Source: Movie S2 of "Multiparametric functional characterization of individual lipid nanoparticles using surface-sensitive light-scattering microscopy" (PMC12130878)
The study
The authors use waveguide evanescent-field microscopy with microfluidics to measure single mRNA-carrying lipid nanoparticles (LNPs) and compare two formulations differing in DSPC and PEG-lipid content. There are no cells: biotinylated LNPs are tethered by streptavidin to a supported lipid bilayer (POPC with biotin-PEG-lipid) on the chip, a simple membrane mimic.

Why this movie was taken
It shows the low-DSPC formulation (4.65 mol-% DSPC, 0.7 mol-% DMPE-PEG) while the surrounding PBS is exchanged from pH 7.4 to pH 6, to mimic early endosomal acidification. Single greyscale panel, apparently the label-free scattering channel (probably 488 nm; not stated for this movie). Bright spots are surface-bound particles; silica reference particles may also be present. Spot brightness depends on particle size, refractive index and closeness to the surface. The caption gives 0.5 frames per second (2 s per frame), played 50x faster; field about 100 µm. No clock or scale bar is visible in the frames shown; the exchange time is not marked.

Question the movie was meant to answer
How, if at all, do individual bound LNPs respond when the surrounding pH is lowered?

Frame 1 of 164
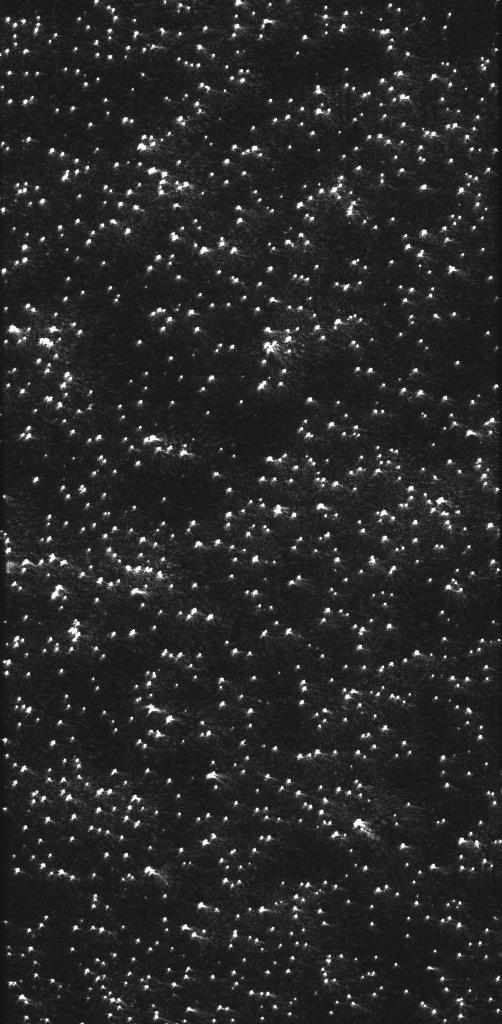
Roughly 1,100 mRNA-loaded lipid nanoparticles sit on a supported POPC bilayer, each held by streptavidin linking its biotin to biotin-PEG-lipids in the membrane, and they probably still bathe in PBS at pH 7.4. In LNPs generally, an ionizable lipid packs with mRNA and cholesterol in the core, while DSPC and PEG-lipid concentrate at the surface. Near neutral pH most of the ionizable lipid is uncharged. Acidification protonates it, and in endosomes this is thought to drive binding to anionic lipids, rearrangement of the particle and, occasionally, mRNA release. Dropping to pH 6 tests the particle's own part in that response, on a membrane whose main lipid, POPC, carries no net charge. The low DSPC content may matter most: DSPC forms a stiff, gel-like layer at the surface, and in earlier work particles with this DSPC and PEG-lipid content fused with anionic bilayers about three times more often at pH 6 than high-DSPC ones, although they carry the denser PEG layer of the two (PMC11363135).

For now the particles appear intact and mostly separate, as discrete scattering spots spread unevenly over the bilayer, with some crowded groups that could be neighbours or aggregates. Their brightness varies widely, which fits a population mixed in size, lipid and water content, and distance from the surface, though the brightest spots look saturated and may hide differences. Some may be silica references, which should not respond to pH. One frame cannot show whether particles diffuse on their tethers.

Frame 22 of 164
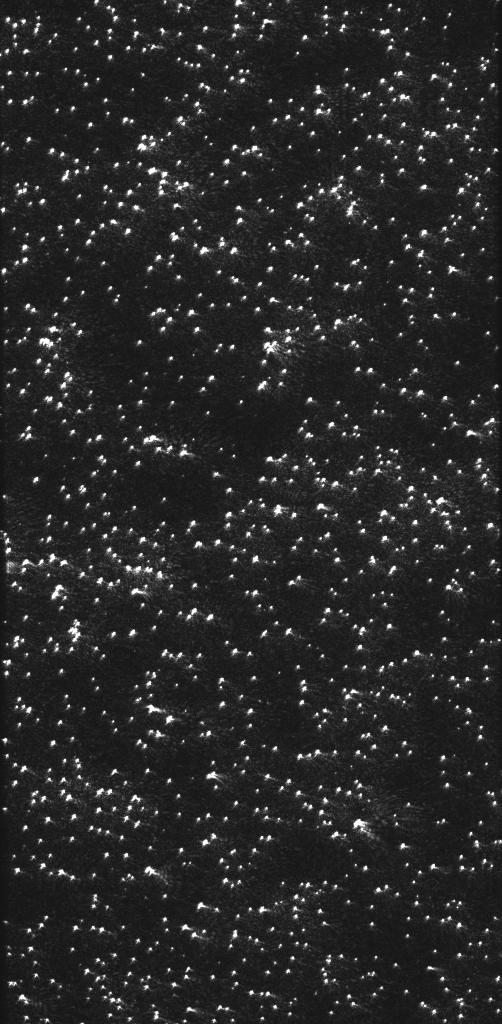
The tethered LNPs sit through about 36 s of complete stability and then begin to fail: none of the roughly 1,100 particles is lost until about 38 s, and about eight, scattered over the field, lose their scattering in the last 4–6 s of this interval. The quiet stretch serves as the particles' own baseline, so this sudden start suggests that something in their surroundings has just changed, probably the first arrival of acid or a change in flow. The rest hold their scattering strength, so any early protonation leaves size and refractive index nearly unchanged; saturation could hide small shifts in the brightest ones.

The most obvious loss is a very bright particle or small aggregate at the edge of a crowded group, which vanishes from one frame to the next, within 2 s, leaving no detectable remnant and its neighbours untouched. It may have detached, or collapsed and spread its lipid into the membrane, which would scatter very little.

Neighbouring particles keep the same arrangement, which answers the mobility question: POPC bilayers are normally fluid, and a singly tethered particle would be expected to wander, so these LNPs are probably held by several biotin–streptavidin links or pinned to the support.

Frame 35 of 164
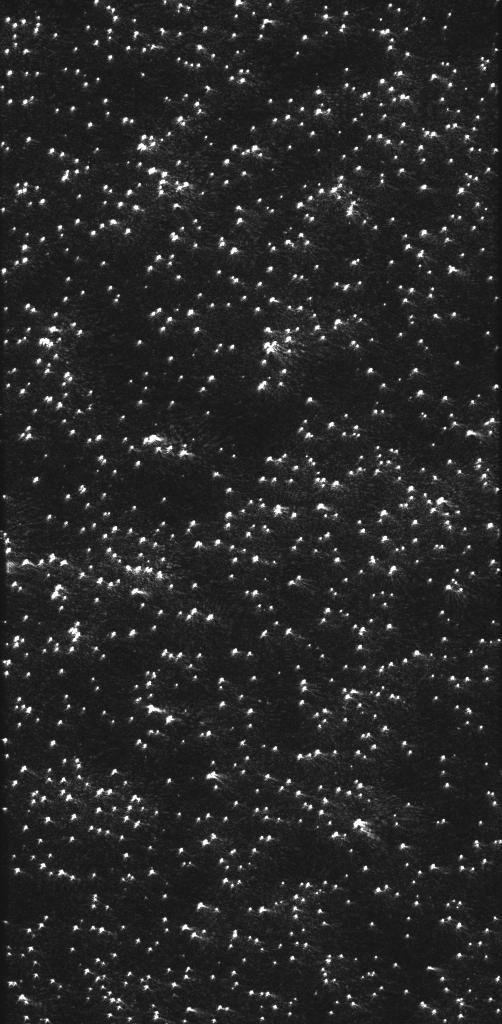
The low-DSPC LNPs are now failing in large numbers, at the fastest rate so far: in these 26 s about 60 particles lose most or all of their scattering, against none in the first 36 s, bringing the total to about 70, or 6%. Such a synchronised rise after a stable baseline is what a change of buffer would produce, and it fits the arrival of pH 6 shortly before. In earlier work, LNPs with this DSPC and PEG-lipid content, tethered to an anionic bilayer, began to fuse about 10 s after a drop to pH 6, each losing more than 90% of its scattering (PMC11363135).

Each particle fails alone and abruptly. Its scattering stays flat, then falls within one 2 s frame, usually to background, so no swelling or gradual shrinkage precedes it. One member of a close pair disappears while its partner stays, and one isolated, very bright particle or aggregate drops to a small remainder near the end. Collapse of the particle, with its lipid spreading into the bilayer or its contents escaping, is therefore the likelier reading. Detachment by flow would look much the same in scattering alone, but under the same exchange the companion high-DSPC particles almost all stay, so drag on the tethers is a weaker explanation unless their anchoring differs. Most particles are still in place and unchanged.

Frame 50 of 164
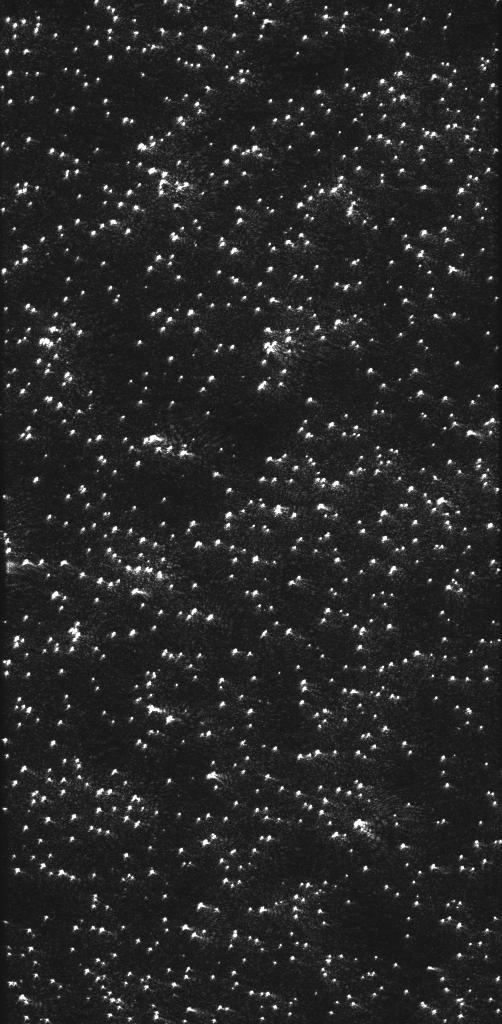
The LNPs continue to fail one by one at a high but falling rate: about 40 more lose most or all of their scattering in these 30 s, taking the total to about 110, or 10%. The survivors keep their positions and show no collective brightening or dimming. The response is thus all-or-none for each particle but shared in timing across the population, as expected if acid sets a common trigger and each particle crosses its own threshold after its own delay.

The clearest event is in a compact group of touching or overlapping particles, which abruptly becomes smaller about 14 s into the interval, while the remainder stays in place. One member has probably collapsed or left, and its partners neither brighten nor follow it. Elsewhere too, losses are spread over the whole field with little tendency for neighbours to go together, so one failure does not set off the next.

The spread of waiting times probably reflects differences in how quickly charged ionizable lipid becomes exposed at the particle surface, through the DSPC, cholesterol and PEG-lipid covering it; that step was proposed to limit fusion in earlier work on anionic bilayers (PMC11363135). Scattering alone still cannot separate collapse from detachment.

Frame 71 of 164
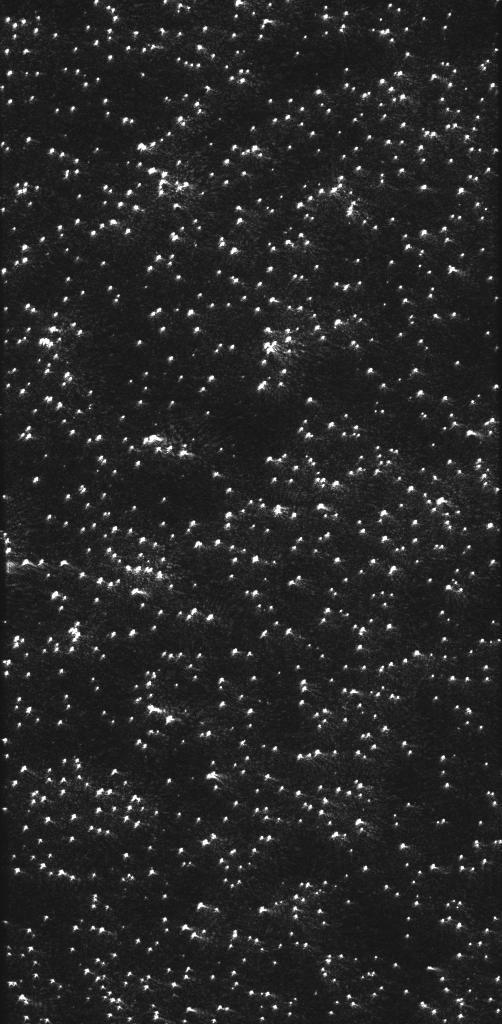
The wave of LNP failures is dying down: about 23 more particles lose most or all of their scattering over these 42 s, roughly a quarter of the peak rate, for a total of about 134, or 12%. The remaining particles keep their places and scattering strength. A decline while most of the population is still present suggests that only a susceptible minority responds readily at this pH, rather than every particle carrying a constant risk.

One very bright aggregate in a crowded group abruptly loses most of its scattering, in two successive frames 12–14 s into the interval, leaving smaller neighbouring particles that then stay stable. The surrounding speckle weakens too, as expected when a strong scatterer goes. Scattering rises roughly with volume squared for small particles, so losing one or two large members could account for the drop.

More of the losses now leave a dim remnant at the same spot, whereas most earlier ones left nothing detectable. A remnant fits a particle that has shed most of its lipid but stays bound, or a cluster that has lost its larger member. Particles failing in this interval also tend to be brighter than the first to go, so larger LNPs may need longer exposure or more charge before they give way.

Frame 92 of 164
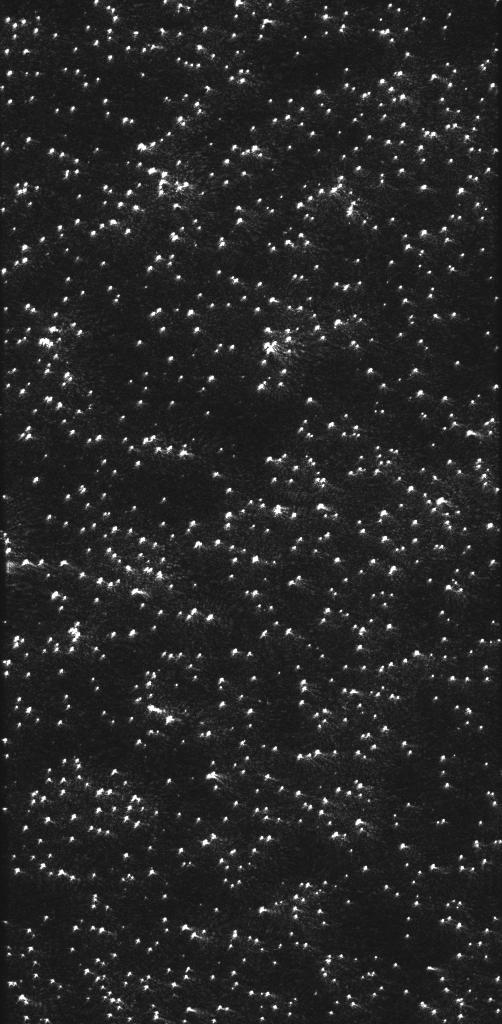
LNP failures have slowed to a trickle: about a dozen particles lose most or all of their scattering in these 42 s, for a total of about 146, or 13%. Nearly all the others keep their positions and scattering strength. An isolated particle disappears within the first 8 s, and the brightest member of a crowded row persists until it vanishes about 34 s in, within one 2 s frame.

That large particle or aggregate leaves a few smaller neighbours, which become easier to resolve as its surrounding speckle weakens. They neither brighten nor move, so they give no sign of having taken up its material or depended on it for anchoring. Its stability for some 135 s after the first failures, then abrupt loss, argues against gradual shrinkage, although saturation could hide early changes.

Rapid rupture with release or spreading of its lipid fits; detachment is not excluded. The long tail of late failures suggests that even in the same acid some particles take minutes to reach the point of collapse, probably because of differences in size, surface lipid or mRNA content.

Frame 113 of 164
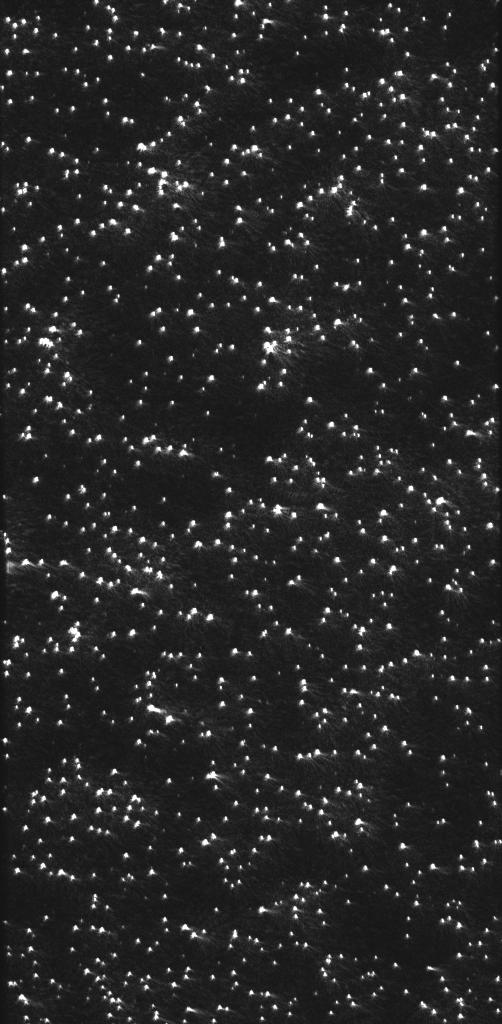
The LNPs that remain are an anchored, mostly stable population about 225 s into the movie, and failures are now rare: about six in these 42 s. Three come within the first few seconds, in well-separated particles whose neighbours persist, and the others follow about 20 and 40 s in. Several of these drop abruptly to a dim spot that stays exactly where the particle was, rather than to nothing. Such a remnant favours partial collapse, with most of the lipid lost and a core still tethered, over detachment of a whole single particle, unless the spot was a cluster of two.

All surviving particles brighten together by roughly 5–7% partway through, with a slight change in spot shape and background texture. This looks like focus or illumination, so I would not read it as particles swelling.

The survivors' ionizable lipid has presumably had time to charge if pH 6 buffer arrived near the first failures, yet it has not caused general disassembly. That is plausible, because protonated lipid can stay bound to mRNA, and the surface lipid of these particles may keep it covered. Internal rearrangement that barely changes scattering would remain invisible here.

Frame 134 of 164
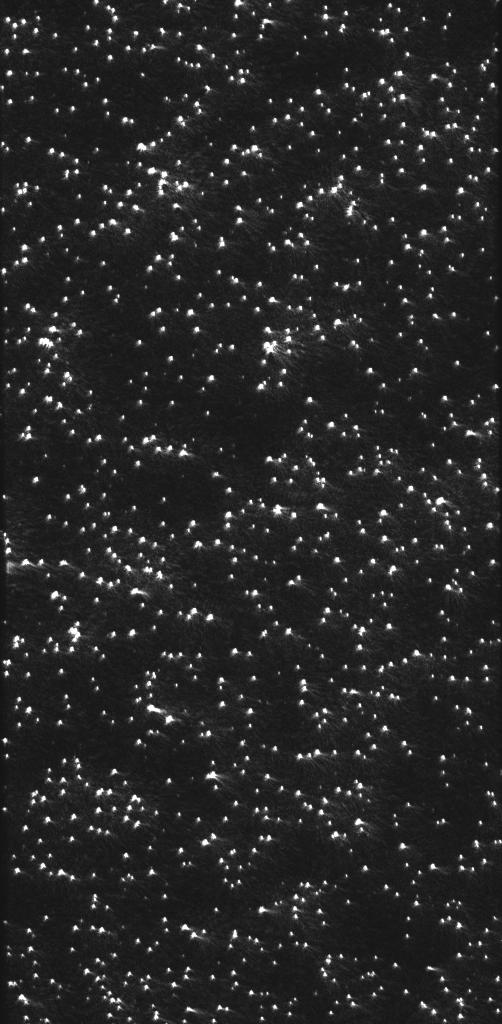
The surviving LNPs hold steady through this 42 s interval, to about 265 s, and the wave of failures is almost over: only about three particles still lose most of their scattering, each abruptly and far from the others, at roughly 4, 14 and 38 s in. Isolated particles and crowded groups otherwise keep their arrangement and scattering strength; small flickers in spot shape and background come and go, so they do not indicate swelling or shrinkage.

The near-standstill, with about 86% of the particles still present, fits a susceptible minority having already responded. It does not mean that the stimulus has gone, since a lasting change to pH 6 would leave the same pattern once the easily triggered particles are used up. Most particles of this low-DSPC formulation thus tolerate the new conditions without visible disassembly or collapse onto the POPC bilayer. Protonation and modest internal rearrangement could still be under way, since neither need change scattering enough to show, especially in saturated particles.

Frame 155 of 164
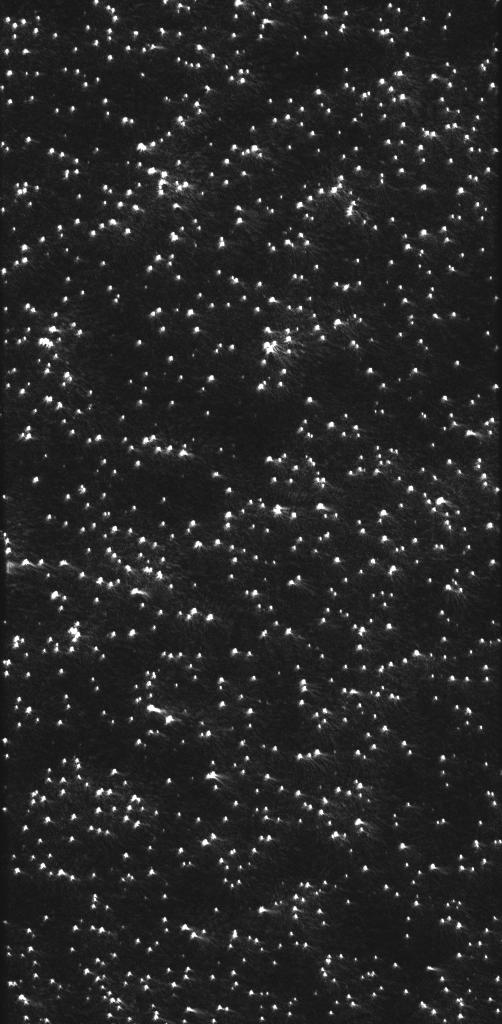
The surviving LNPs remain intact and immobile through another 42 s, to about 310 s, and individual particles, close pairs and rows keep their arrangement. About three isolated failures still occur in the last 20 s, two of them partial, in which a spot drops abruptly to a dimmer one, and one complete. Brief changes in background grain affect the whole field and reverse, so they do not report particle swelling or rearrangement.

At this rate, failures are some thirty times rarer than at the peak of the wave, which strengthens the idea that a susceptible minority went early and left particles that resist. The partial drops fit loss of one member from an unresolved cluster, or of much of one particle's lipid.

In LNPs of similar composition, the ionizable lipid accessible to a surface dye is half charged near pH 6.6 and about 80% charged at pH 6 (PMC11363135), and protons equilibrate quickly. If the survivors are at pH 6, charging is therefore unlikely to be what limits them; a structural step, such as exposing charged lipid through the DSPC, cholesterol and PEG-lipid at the surface, is a better candidate. Without anionic lipids in the membrane, that step may get little electrostatic help.

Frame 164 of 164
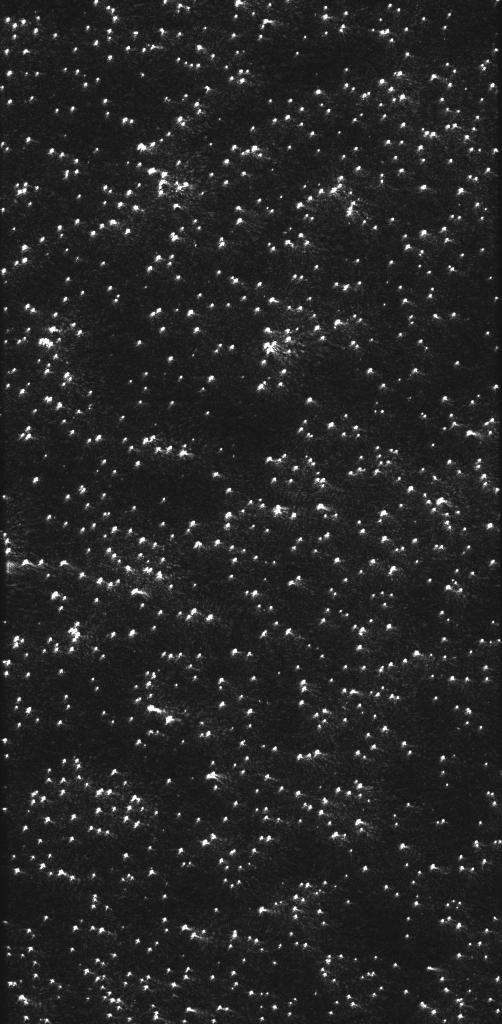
The LNPs that outlasted the wave of failures end the movie anchored and unchanged. Over these last 18 s, to about 325 s, individual particles, close pairs and crowded groups keep their places and scattering strength, and I see no new clear loss. The grain around the brightest groups varies from frame to frame, so it does not report lipid spreading.

Across the whole movie, about 155 of some 1,120 particles, or 14%, lost most or all of their scattering, each in an abrupt step. None went in the first 36 s, half of the losses fell within the next 35 s or so, and the rest trailed off. That is a synchronised response of a minority, most likely to the arrival of pH 6, rather than steady background loss. In other work on an anionic, endosome-like bilayer, LNPs with this DSPC and PEG-lipid content fused in about 54% of cases on porous silica but in fewer than 15% on flat glass (PMC11363135), so the minority here is not unusual for a flat support, and collapse evidently does not require anionic lipid to have been added to the bilayer, if collapse is what these losses are. Swelling, rearrangement or mRNA release could still have occurred in survivors; detecting them would need unsaturated traces or labelled mRNA.

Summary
Biotinylated LNPs are held by streptavidin on a POPC bilayer. Lowering the pH should protonate their ionizable lipid, which in endosomes is thought to promote binding to anionic lipids, rearrangement and mRNA release. Here roughly 1,100 particles start out anchored, mostly separate and widely varied in scattering. For about 36 s nothing is lost. Then, from about 38 s, particles fail one by one across the whole field: about 8 by 42 s, 70 by 68 s, 110 by 98 s, 134 by 140 s, 146 by 182 s and about 155 (14%) by the end.

Each failure is abrupt. Scattering stays flat and then falls within one 2 s frame, mostly to background, in ordinary particles as well as in bright aggregates. Some losses, especially later ones, leave a dim remnant in place. Neighbours are unaffected and survivors stay put, with only small field-wide brightness changes that look like focus.

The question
Individual low-DSPC LNPs respond in an all-or-none way: a minority abruptly loses nearly all its scattering, and most show no visible change. Comparing frame 1 with 22, 22 with 35, and 35 with 50 shows the wave begin and peak; frames 113 to 164 change little. Acid is the likely trigger, because the losses start together after a stable baseline, and because in the companion movie of high-DSPC LNPs put through the same exchange only about 10 of 860 particles (1%) were lost in over 13 minutes. The exchange time is unmarked and there is no constant-pH control for this formulation, so this remains an inference.

What the loss is, scattering cannot say alone. Collapse or fusion fits best: in earlier work, LNPs with this DSPC and PEG-lipid content fusing with an anionic bilayer lost more than 90% of their scattering (PMC11363135). Detachment by flow is less likely, since high-DSPC particles stay and bright particles are not lost markedly more often than dim ones, but it is not excluded. Saturated spots could hide modest swelling, mRNA release is not measured, and silica references, if present, cannot be told apart.

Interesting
First, 14% respond although no anionic lipid was added to the bilayer. The same earlier study found about 54% fusion at pH 6 on an anionic bilayer over porous silica and under 15% on flat glass, so the support may limit the response as much as membrane charge. My confidence in the comparison is moderate. Repeating the exchange with anionic and neutral bilayers on one support would test it.

Second, brighter particles tend to fail later, although all brightness classes fail in similar proportion (about 12–17%). Larger LNPs may need longer to expose enough charged lipid; earlier work found that smaller LNPs fuse at milder acidity (PMC11363135, PMC12673520). My confidence is moderate for the trend and low for the cause. Unsaturated scattering, with labelled lipid and labelled mRNA, would separate size effects from clustering and collapse from detachment.

Third, survivors do not wander on a normally fluid membrane. Several tethers per particle, or pinning to the support, could explain this. I am confident of the immobility but unsure of its cause. Varying biotin-PEG-lipid density and measuring bilayer fluidity by photobleaching recovery would test it.

